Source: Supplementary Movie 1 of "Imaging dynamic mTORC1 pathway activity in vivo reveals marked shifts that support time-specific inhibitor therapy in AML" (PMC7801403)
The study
The authors make fluorescent probes to follow mTORC1 activity, proliferation and apoptosis in single mouse AML cells, in culture and in the bone marrow of living mice, including during chemotherapy.

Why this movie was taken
It is an in vitro test of the apoptosis probe SCAT3.2. The cells are a mouse AML line carrying the MLL-AF9 oncogene and stably expressing the probe (FM4-SCAT3.2), cultured with the chemotherapy drug Ara-C (cytosine arabinoside). SCAT3.2 joins Amcyan to a yellow fluorescent protein through a caspase-3-sensitive sequence; FRET occurs while the probe is intact and is lost when it is cut. Display colours: green, FRET positive (live); red, FRET negative (apoptotic). The grey layer looks like transmitted light, but the text does not say so. Single panel, 8 h of Ara-C treatment; no clock or scale bar is visible in the first and last frames, and the frame interval is not stated.

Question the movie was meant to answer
Does the probe signal of individual AML cells change during Ara-C treatment, and if so, over what time?

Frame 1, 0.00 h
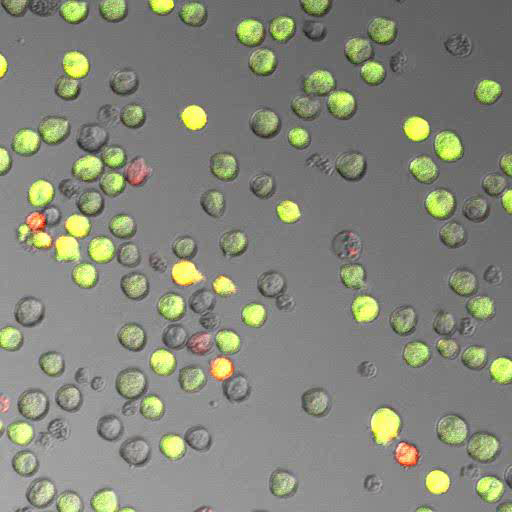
These are mouse AML blasts driven by MLL-AF9, an oncogenic fusion that sustains a self-renewing, proliferative myeloid programme. They grow as separate round cells, and each carries its own caspase-3 sensor. While SCAT3.2 is intact, Amcyan passes energy to its yellow partner. Active caspase-3 cuts the linker and FRET is lost irreversibly in that molecule. Ara-C is known to be phosphorylated inside cells and built into DNA, stalling replication. Cells in S phase are therefore hit first, and the damage can lead through mitochondrial permeabilization to caspase-3. Because cells are at different cycle stages, they would probably switch at different times.

At the start, most blasts are smooth, round and FRET-positive, so caspase-3 is largely silent, though probe brightness varies widely, probably reflecting expression level. A few cells are already FRET-negative, several of them shrunken or ragged, which fits apoptosis. Small, granular bodies with little or no probe signal look like dead remnants. This death may be culture background or drug exposure before imaging; the frame cannot say which. Some very bright cells show both signals, from partial cleavage or simply from strong expression spilling into both channels, so only a change over time within one cell will be convincing.

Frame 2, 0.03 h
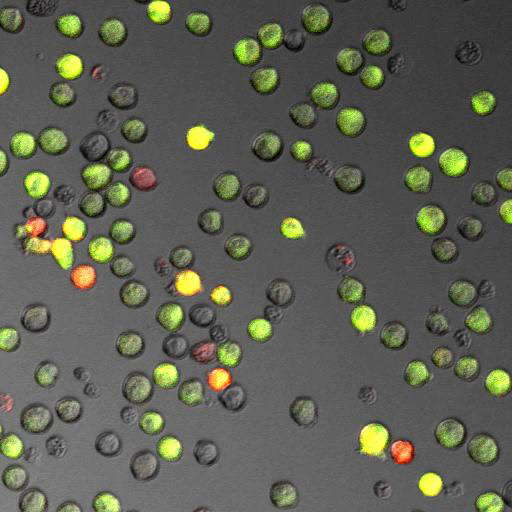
Caspase-3 appears to have fired in one blast. In the crowded group at the left, a smooth, round cell that was FRET-positive is now strongly FRET-negative in almost the same place, while the bright cell beside it keeps its FRET signal. No FRET-negative cell nearby is missing, so a swap is unlikely, though one interval cannot exclude it. The cell has not visibly shrunk or fragmented, so cleavage probably came before collapse. Living cells have drifted a third of a cell diameter or more between the two images, so the real gap is probably nearer 9 minutes than the 2 the label implies; the switch is fast, but its exact speed is unresolved. Whether Ara-C or background death triggered it is unknown.

The other blasts stay mostly FRET-positive; their richer look goes with a dimmer transmitted-light background, not clearly with more probe. Several very bright cells change outline, gaining or losing a pointed protrusion without switching, so this probably reflects cortical actin activity or blebbing. A small FRET-negative body among the upper-left cells has probably drifted in.

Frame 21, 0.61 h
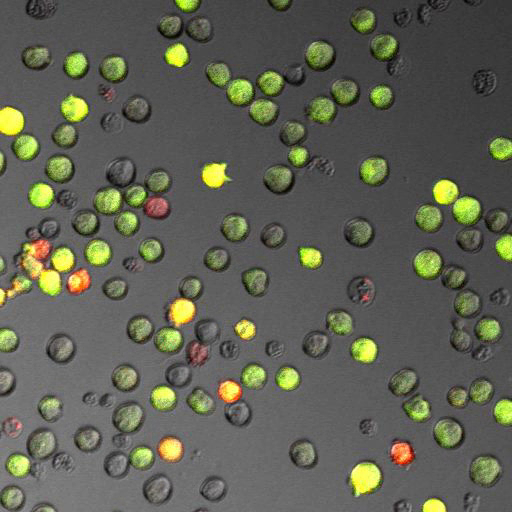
The blast that switched at 0.03 h now enters the execution phase of apoptosis, which supports the earlier reading that probe cleavage came before collapse. By 0.21 h, in the very next distinct image, its round outline breaks into blebs. These persist to 0.52 h, and by 0.61 h the cell is smaller and more compact, still FRET-negative. In other cells, caspase-3 cleaves ROCK1, and the active fragment makes actomyosin squeeze the cortex into such blebs [PMC11139034]. That probably happens here.

A second blast has now fired: in a pair in the lower part of the culture, one cell is FRET-positive through 0.52 h and clearly, though perhaps not completely, shifted toward FRET-negative at 0.61 h, still smooth and round, while its neighbour is unchanged. New images come only about every 9 minutes, so caspase-3 acted within that window. A switch in one cell of a pair fits cell-autonomous activation; the partial shift suggests that much of the probe is still being cut. Most blasts keep FRET, including bright ones that change shape, so protrusions alone do not signal caspase-3 activity. Two scattered deaths cannot yet be attributed to Ara-C.

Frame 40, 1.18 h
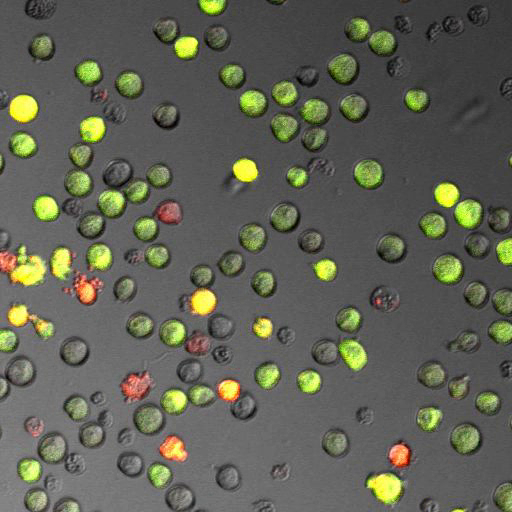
A third blast has now shown the whole sequence from switch to blebbing. In the lower left, a dim FRET-positive cell is FRET-negative but still smooth and round at 0.79 h, covered in blebs by 0.91 h, and a ragged, intact cluster by 1.18 h. Caspase-3 cleavage of the probe therefore preceded cortical collapse, which followed in the next image, about 9 minutes later.

The second blast, in its pair, took longer: it moved further toward FRET-negative by 0.79 h, so its probe was cut over more than one imaging step, and it stayed round then, became angular at 0.91 h and lobed by 1.06 h. In the left group, the first blast to switch splits into two lobes and then sheds small bodies around a compact core, consistent with apoptotic body formation. Another dim FRET-negative cell nearby remains unblebbed throughout, so the delay between cleavage and blebbing varies widely.

Neighbours of dying cells mostly keep FRET, and one bright, spiky blast rounds up again without switching. Deaths remain scattered, so Ara-C's contribution is still unproven.

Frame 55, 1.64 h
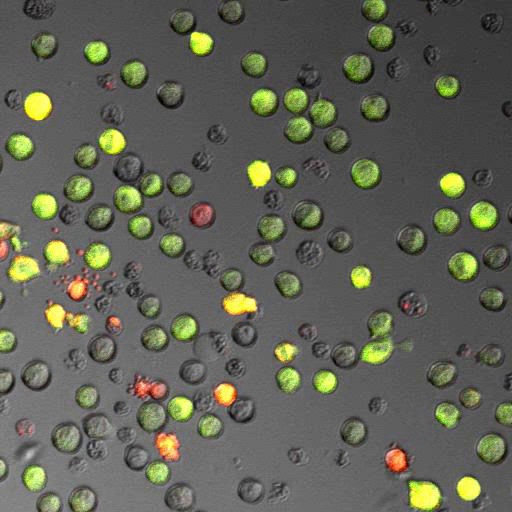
The interval is mainly about how apoptotic blasts come apart; I see no clear new FRET switch. The left-group cell that shed bodies keeps its compact FRET-negative core while the fragments spread outward, so they have probably detached and are drifting. The third blast, ragged at 1.18 h, gathers into a smooth lobe beside a cluster of small bodies.

One dim FRET-negative cell takes another course: still compact at 1.33 h, it is swollen with weaker probe signal at 1.48 h, and by 1.64 h is a pale sphere around a granular body with its probe gone. This fits secondary necrosis, in which water enters, the membrane fails and cytosol leaks out. The unblebbed FRET-negative cell nearby still holds its round shape, so caspase-3 cleavage does not commit cells to one timetable.

A very bright dual-signal cell, round through 1.58 h, is lobed at 1.64 h, without clear FRET loss. Remnants accumulating at left settle into focus or drift in, so they are not new deaths; one small FRET-negative body appears over a dim living cell at 1.33 h and comes to rest beside it.

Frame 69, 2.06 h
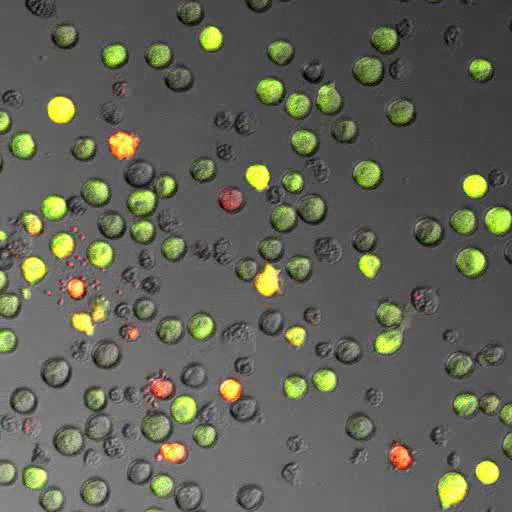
Caspase-3 has now fired in a very bright blast above the left group, giving a fourth clear switch. It is FRET-positive at 1.70 h, strongly shifted toward FRET-negative but still round at 1.79 and 1.85 h, angular by 1.91 h and blebbed at 2.06 h. Its outline therefore began to fail by the next imaging step, about 9 minutes after the switched but round stage, as in the third blast. Because it looked dual-signal before switching, strong expression rather than partial cleavage probably explains at least some such cells.

At the left border, a FRET-negative blast, probably the one present since the start, is a swollen, pale sphere at 1.91 h and a granular remnant by 2.06 h, so its membrane has probably failed in secondary necrosis. The earlier pale sphere has likewise collapsed to granules.

Blebbing does not always end in scattering: the blebbed cell low in the left half draws into two lobes and then one compact body, probably through continued actomyosin contraction. The dim FRET-negative cell distorts briefly but is round again, still without sustained blebbing. Neighbours mostly keep FRET, so deaths remain scattered.

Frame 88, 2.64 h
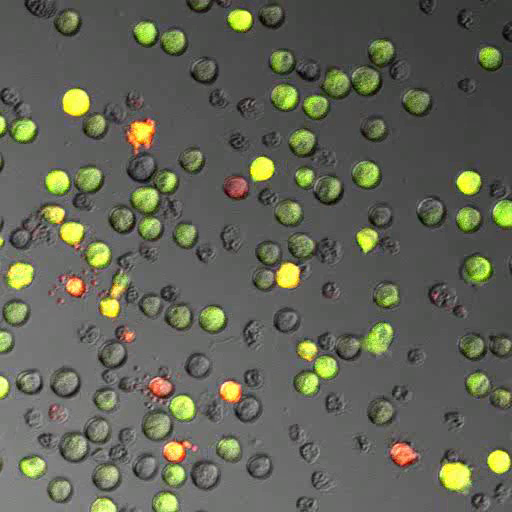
I see no clear new caspase-3 switch in these 35 minutes. The system is mostly working through deaths already under way. The fourth blast has kept blebbing since 2.06 h, its blebs changing and its outline growing more ragged without obvious scattering, so its cortex is probably still being squeezed by actomyosin long after the probe was cut. Two earlier FRET-negative cells low in the left half are further along. The second blast rounds into a smooth core as small bodies lie to one side. The third rounds into a smooth core still ringed by small bodies, but these have lost much of their probe signal while the core keeps it, so the bodies probably leak before the core does. The dim FRET-negative cell remains round.

Living blasts also remodel. In a touching pair in the right half, one FRET-positive cell spreads irregular protrusions around 2.36–2.45 h, elongates and parts from its neighbour, still FRET-positive, which suggests actin-driven crawling. The bright, spiky dual-signal cell near the centre rounds up without clear further FRET loss. Sustained FRET change, rather than shape, remains the better sign of caspase-3 activity.

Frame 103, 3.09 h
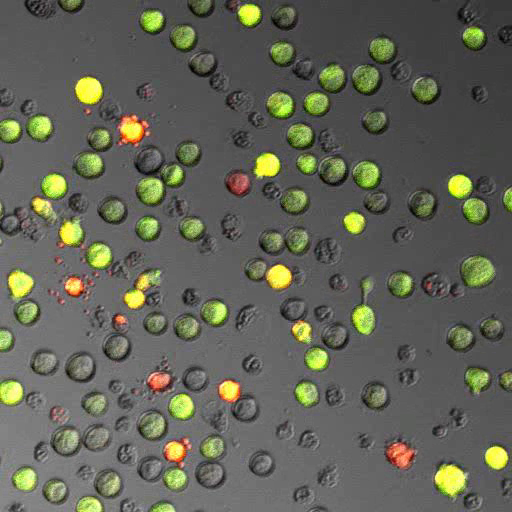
I see no clear new caspase-3 switch in these 27 minutes; the main change is that the fourth blast goes from blebbing to breaking into apoptotic bodies. Its ragged outline resolves by 2.94 h into small round beads around a compact, FRET-negative core, and a small body already lies free beside it from 2.79 h. Blebs have probably pinched off or become thinly necked as actomyosin squeezes the core. That puts fragmentation roughly an hour after the switch, much slower than probe cleavage. The dim FRET-negative cell stays round.

The motile blast in the right half retracts its broad protrusions and by 3.09 h is a smooth oval joined by a thin tether to a small bulb, still FRET-positive. This fits a uropod or protrusion left stretched by cortical contraction, not death. In the left group, a dual-signal cell elongates, with one end appearing more FRET-positive than the other; movement between channel exposures could mimic that, so I would not call it partial cleavage.

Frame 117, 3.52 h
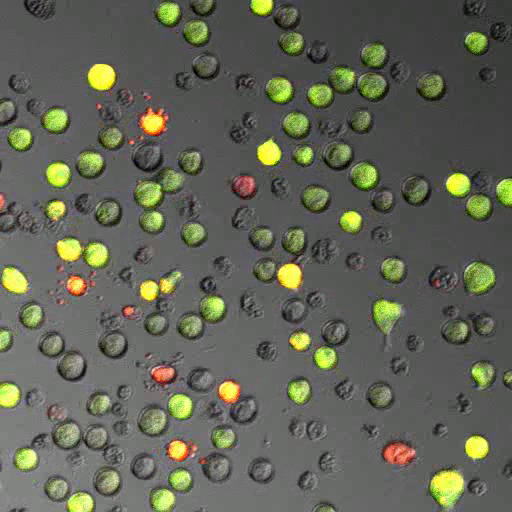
Caspase-3 has probably fired in a blast cut by the left border: the visible part is FRET-positive through 3.09 h, intermediate from 3.24 h and strongly FRET-negative by 3.52 h. Only a sliver is in view, so a swap cannot be excluded. Elsewhere I see no clear new switch; living blasts remodel while dying ones keep shedding or smoothing. The tethered blast in the right half thickens along its tether by 3.24 h, reaches toward a neighbour around 3.36–3.45 h, then has a broad front on the former bulb side and a thin tail opposite at 3.52 h, still FRET-positive. The bulb I suggested might be a uropod was therefore more likely a protrusion into which the cell body flowed, probably by actin-driven advance and rear contraction.

The fourth blast keeps a compact FRET-negative core ringed by beads, while a few bodies lie farther away, so shedding is gradual and incomplete. In the lower right, a ragged FRET-negative cell smooths into an oval, suggesting that its surface projections were retracted or lost. The elongated dual-signal cell at left becomes compact without a sustained FRET change, leaving partial cleavage unsupported. The dim FRET-negative cell remains round.

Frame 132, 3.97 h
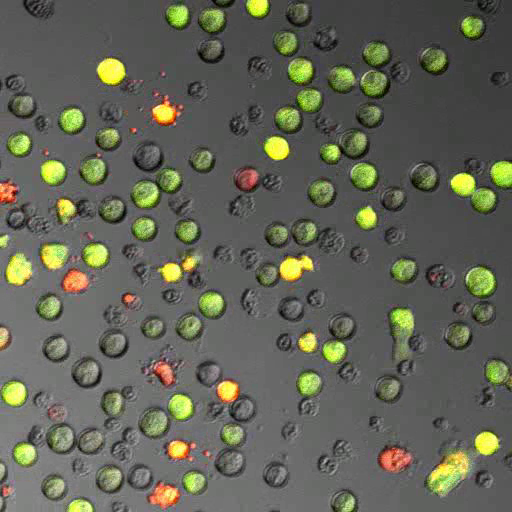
Caspase-3 fires in a fifth blast in full view, the first since 1.79 h. Low in the left half, it is FRET-positive and round at 3.58 h, partly shifted but still round at 3.67 h, further shifted and irregular by 3.82 h, and blebbed at 3.97 h. Probe cleavage thus again starts before cortical collapse, which follows within about two imaging steps, some 17 minutes. The left-border blast that probably switched at 3.24 h comes further into view and is ragged and blebbed by 3.82 h, which supports true apoptosis. Another cell cut by the left border is FRET-positive at 3.82 h and partly shifted at 3.97 h while staying round, probably a sixth numbered switch. Deaths close in time fit Ara-C damage reaching threshold asynchronously, but do not prove it.

The left-group core, which belongs to the first blast to switch, loses its closest bodies and is larger and smoother by 3.97 h, so it is probably taking in water.

Living blasts keep remodelling: the motile one turns, still FRET-positive, trailing a broad, pale rear. A very bright blast at lower right spreads and elongates with patchy dual signal; motion between exposures could cause that. The dim FRET-negative cell stays round.

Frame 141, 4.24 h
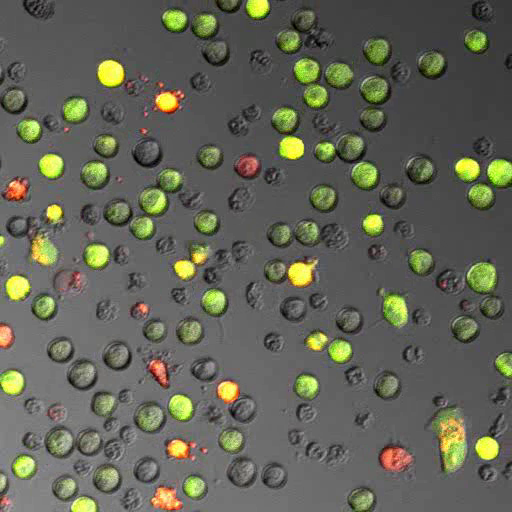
The first blast to switch now loses its membrane barrier, ending apoptosis in secondary necrosis about 4.2 hours after caspase-3 fired. Its FRET-negative core, swollen at 3.97 h, rounds up further by 4.12 h and still holds its probe at 4.18 h. By 4.24 h a pale, larger sphere lies there with only a weakly labelled granular clump, so most of the soluble, cleaved probe has leaked out within one imaging step, about 9 minutes. Pumps probably fail as ATP runs out, letting in water until the membrane gives way. The bodies nearest the core vanished as it swelled; some were perhaps still joined to it and drawn back in. The same swelling and leakage gave the pale sphere at 1.64 h.

I see no clear new caspase-3 switch. The fifth blast keeps its blebs, the sixth, at the border, is more strongly FRET-negative and still round, and the dim FRET-negative cell is still intact. The motile blast draws in its broad rear to a compact, FRET-positive oval, while the bright lower-right blast stays elongated with patchy dual signal.

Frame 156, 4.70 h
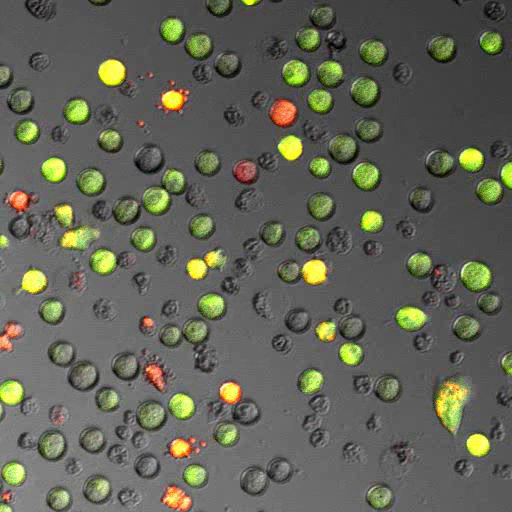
Caspase-3 fires in a seventh blast, and the probe is caught partway. In the upper group, a FRET-positive cell is intermediate at 4.39 h, strongly FRET-negative at 4.55 h and slightly more so at 4.70 h, when it is still round. Cleavage thus took more than one imaging step, roughly 9–17 minutes to strong FRET loss, with no blebbing yet. An intermediate signal in one tracked cell fits progressive cleavage of its probe pool.

The border blast becomes irregular by 4.39 h and two-lobed by 4.70 h, supporting its switch as true apoptosis, with a longer delay than in the fifth.

Another membrane fails: the lower-right FRET-negative oval rounds and dims by 4.39 h, then is a pale ghost around granules by 4.55 h, its cleaved probe probably leaked away. The left-group ghost shrinks to granular debris.

Low in the left half, a nearly probe-free blast turns from smooth to granular between 4.30 and 4.39 h, probably a death the sensor cannot report. The motile blast extends and retracts a protrusion, still FRET-positive.

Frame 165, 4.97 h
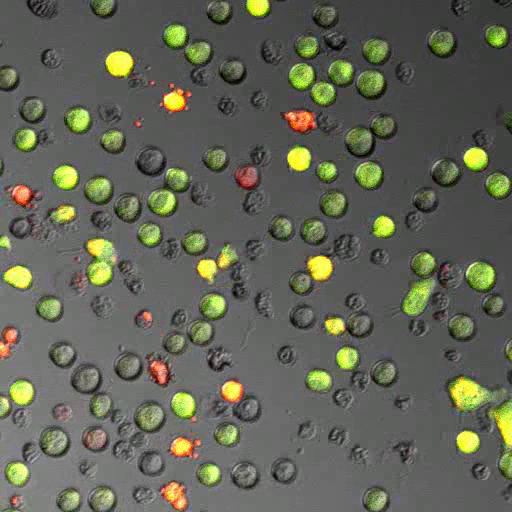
Caspase-3 appears to fire in an eighth blast, this time a weak expresser. Low in the left half, a dim cell is faintly FRET-positive through 4.91 h and dimly FRET-negative at 4.97 h, still round, with its neighbours in place, so a swap is unlikely. The next frames must show whether the change lasts.

The seventh blast now enters execution: still round at 4.73 h, it is irregular by 4.85 h and a ragged, pointed mass by 4.97 h. Its cortex therefore began to give way about two imaging steps, or 17 minutes, after strong FRET loss. The lower-right ghost collapses to granular debris as its pale envelope disappears.

Living blasts crawl. The motile one elongates toward a FRET-positive neighbour and touches it, with fine threads at its rear that look like retraction fibres, suggesting adhesion to the substrate. The left-group dual-signal cell also reaches a neighbour, trailing similar threads. The bright lower-right blast exchanges a thin tail for a broad extension toward another bright cell, without sustained FRET loss. The dim FRET-negative cell stays round.

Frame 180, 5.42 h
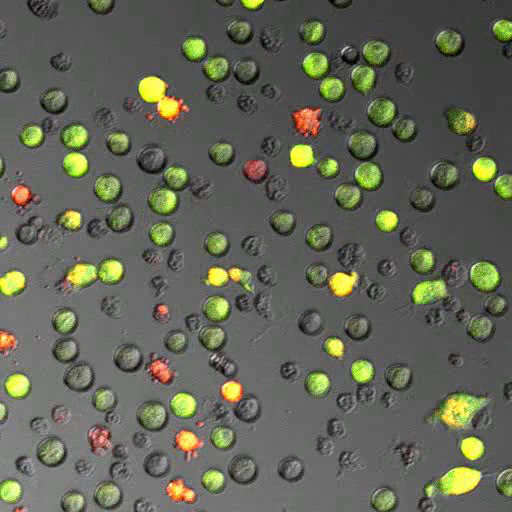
Caspase-3 activation in the eighth blast is now confirmed. Low in the left half, its dim FRET-negative signal persists and is stronger by 5.12 h. The cell stays nearly round through 5.27 h and is a blebbed, ragged mass at 5.42 h. Its cortex therefore failed about three imaging steps, or 26 minutes, after the first shift, later than in most earlier deaths, so even a weak expresser reports the same order of cleavage first and collapse afterward. The seventh blast, pointed at 4.97 h, becomes a rosette of blebs, probably through sustained actomyosin squeezing. I see no further clear switch, and the dim FRET-negative cell still has not blebbed.

Living blasts keep moving. The motile one shortens, leaves its neighbour and broadens on one side while trailing threads, which strengthens the case for adhesive crawling. The lower-right blast parts from its bright neighbour, then spreads in two directions; its thin edges look FRET-positive while its thick body looks mixed. That pattern fits signal spill from strong expression better than partial cleavage.

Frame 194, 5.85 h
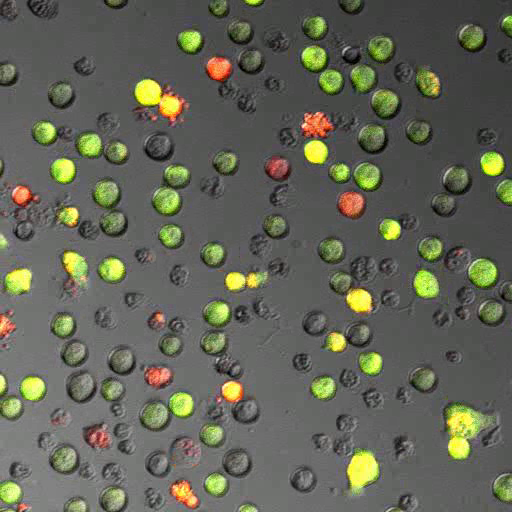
Caspase-3 has now fired in a ninth and a tenth blast. In the upper group, a FRET-positive cell is FRET-negative by 5.70 h. In the right half, another shows a faint mixed signal at 5.70–5.79 h, perhaps early cleavage, and is strongly FRET-negative at 5.85 h. Both remain nearly round, so their cortex has not yet collapsed. Six clear switches since about 3.6 h, against four before and one probable at the border, fit Ara-C damage maturing with delay, but the numbers are small and there is no untreated control.

The second blast ends in secondary necrosis, about 5.2 hours after it switched. Its beaded core loses its fringe and rounds by 5.55 h, is larger and less intense at 5.70 h, and at 5.85 h is a pale sphere with weak granular signal. As in the first blast, smoothing and swelling precede leakage, so the membrane probably fills with water until it fails.

A very bright elongated blast at lower right travels several cell diameters, faster than its neighbours drift, which suggests amoeboid migration. The motile blast reaches a neighbour, then retracts, still FRET-positive. The dim FRET-negative cell remains round.

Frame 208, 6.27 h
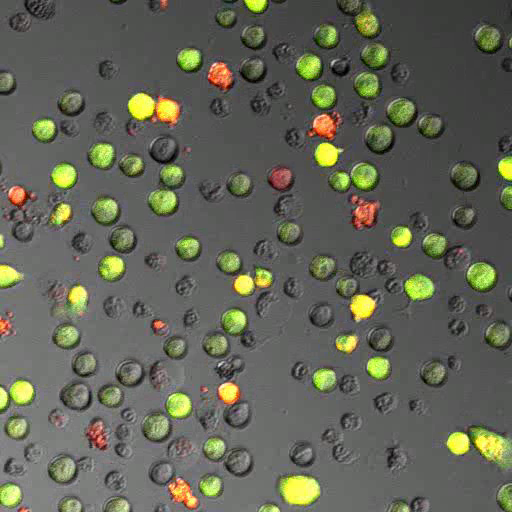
The ninth and tenth blasts now enter the execution phase, and I see no clear new caspase-3 switch. The tenth, in the right half, is still round at 5.91 h but lobed by 6.00 h, one imaging step (about 9 minutes) after strong FRET loss, and is ragged with small bodies by 6.27 h. The ninth, in the upper group, is irregular by 6.00 h and blebbed by 6.15 h. Actomyosin contraction probably drives both collapses.

Low in the left half, the third blast ends in secondary necrosis about 5.5 hours after its switch: its irregular core is swollen and dim at 6.21 h, then a pale sphere around granules at 6.27 h. The second blast's ghost there shrinks to granular debris. The first three blasts to switch have therefore lysed in order, each 4–5.5 hours after caspase-3 fired, which suggests a slow, fairly regular run-down. The fourth loses most of its fringe, leaving a smoother core.

A mixed-signal blast at upper right travels about three cell diameters past its neighbours without sustained FRET loss, suggesting amoeboid migration. The motile blast advances from its rear threads, still FRET-positive. The dim FRET-negative cell remains round.

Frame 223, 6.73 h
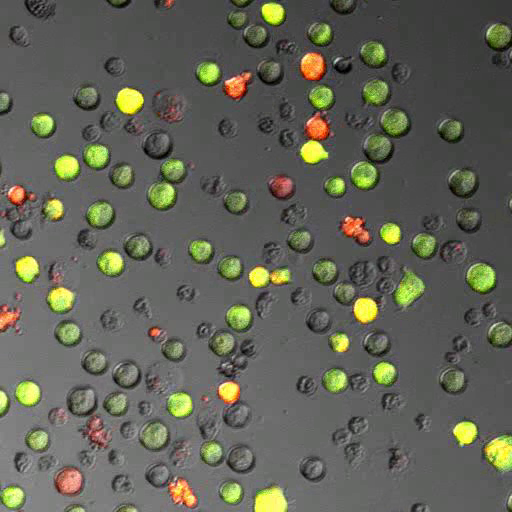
Caspase-3 has now fired in two more blasts, an eleventh and a twelfth. Near the upper group, a FRET-positive cell is mixed at 6.58 h and strongly FRET-negative by 6.73 h. Low at left, a dim one is mixed at 6.58 h, then more clearly FRET-negative. Both were FRET-positive at 6.48 h and are still round, so the intermediate signals fit progressive probe cleavage before cortical collapse.

The fourth blast ends in secondary necrosis, nearly five hours after its switch. It smooths by 6.48 h, is larger and less intense by 6.58 h, and at 6.73 h is a pale sphere with sparse granular signal. Water entry probably diluted the probe before the membrane failed and let it escape; the swollen stage appears in one image only, so it was brief, under about 17 minutes. Its membrane thus stayed tight long after caspase-3 fired, as in the first three blasts, so the delay to lysis is about 4–5.5 hours in all four.

The tenth blast contracts into a few compact lobes. The motile blast spreads into an angular shape, still FRET-positive, and the dim FRET-negative cell remains round.

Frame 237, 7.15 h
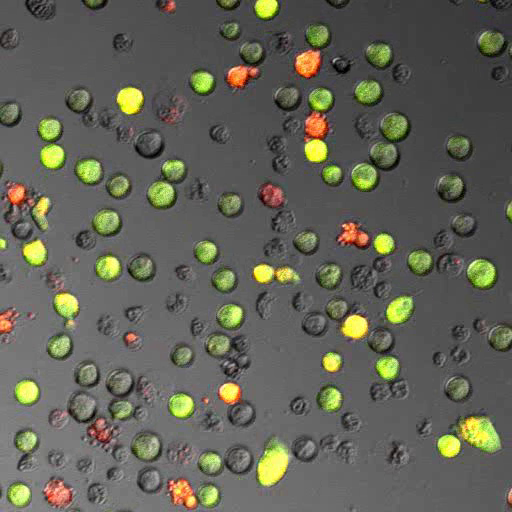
The eleventh and twelfth blasts enter the execution phase almost together. Both are still round at 6.79 h and irregular by 6.88 h, then stay blebbed and ragged, so their cortex failed about two imaging steps, or 17 minutes, after the first FRET shift. The dim twelfth keeps the same order and similar timing as the bright eleventh, so this lag does not depend obviously on probe expression. I see no new switch in full view. A cell cut by the lower-right corner is FRET-positive at 7.00 h and FRET-negative at 7.15 h, a possible switch, though a swap cannot be excluded there.

The long-stable, dim FRET-negative cell looks mottled and less smoothly round at 7.15 h. Its cortex may finally be failing, but one frame cannot establish that.

Living blasts remain motile. The angular blast draws in to an oval by 7.15 h, trailing a thin thread and still FRET-positive, probably as its rear contracts. A very bright blast at lower right moves into view with a smooth FRET-positive margin and granular mixed signal behind it. This uneven distribution, without sustained FRET loss, fits thickness or organelle distribution and spectral spill better than apoptosis.

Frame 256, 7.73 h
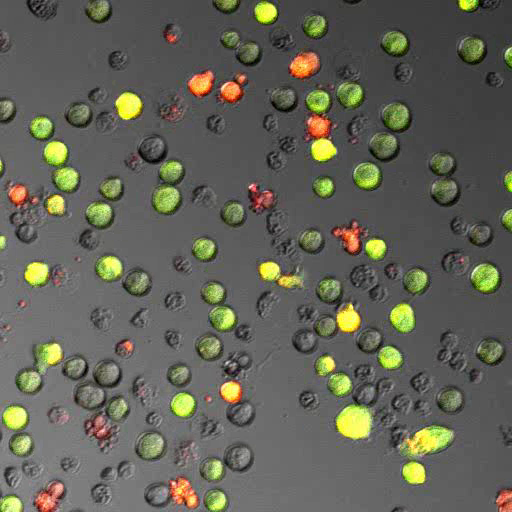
Caspase-3 has now fired in a thirteenth blast, while the long-stable, dim FRET-negative cell finally breaks up. The new one, in the upper group, is FRET-positive at 7.24 h, mixed at 7.33 h and strongly FRET-negative by 7.45 h. It stays nearly round through 7.64 h and is lobed by 7.73 h, so its cortex failed about three imaging steps, or 26 minutes, after the first shift, again after probe cleavage. A cell at the lower-right corner, probably the one that turned FRET-negative at 7.15 h, slips out of view and is back by 7.61 h, FRET-negative and then irregular, which makes a switch there more likely.

The dim cell becomes irregular by 7.33 h and a cluster of lobes and small bodies by 7.73 h, confirming last note's suspicion. After at least 7 hours FRET-negative with no sustained blebbing, it suggests that probe cleavage and cortical contraction can be widely uncoupled, perhaps through weak caspase or ROCK1 activity.

Living blasts still crawl. The motile one touches a neighbour through a narrow extension at 7.45–7.55 h, trailing a long thread, then rounds up FRET-positive. The very bright lower blast travels about three cell diameters and also rounds without FRET loss, as expected if contraction follows protrusion.

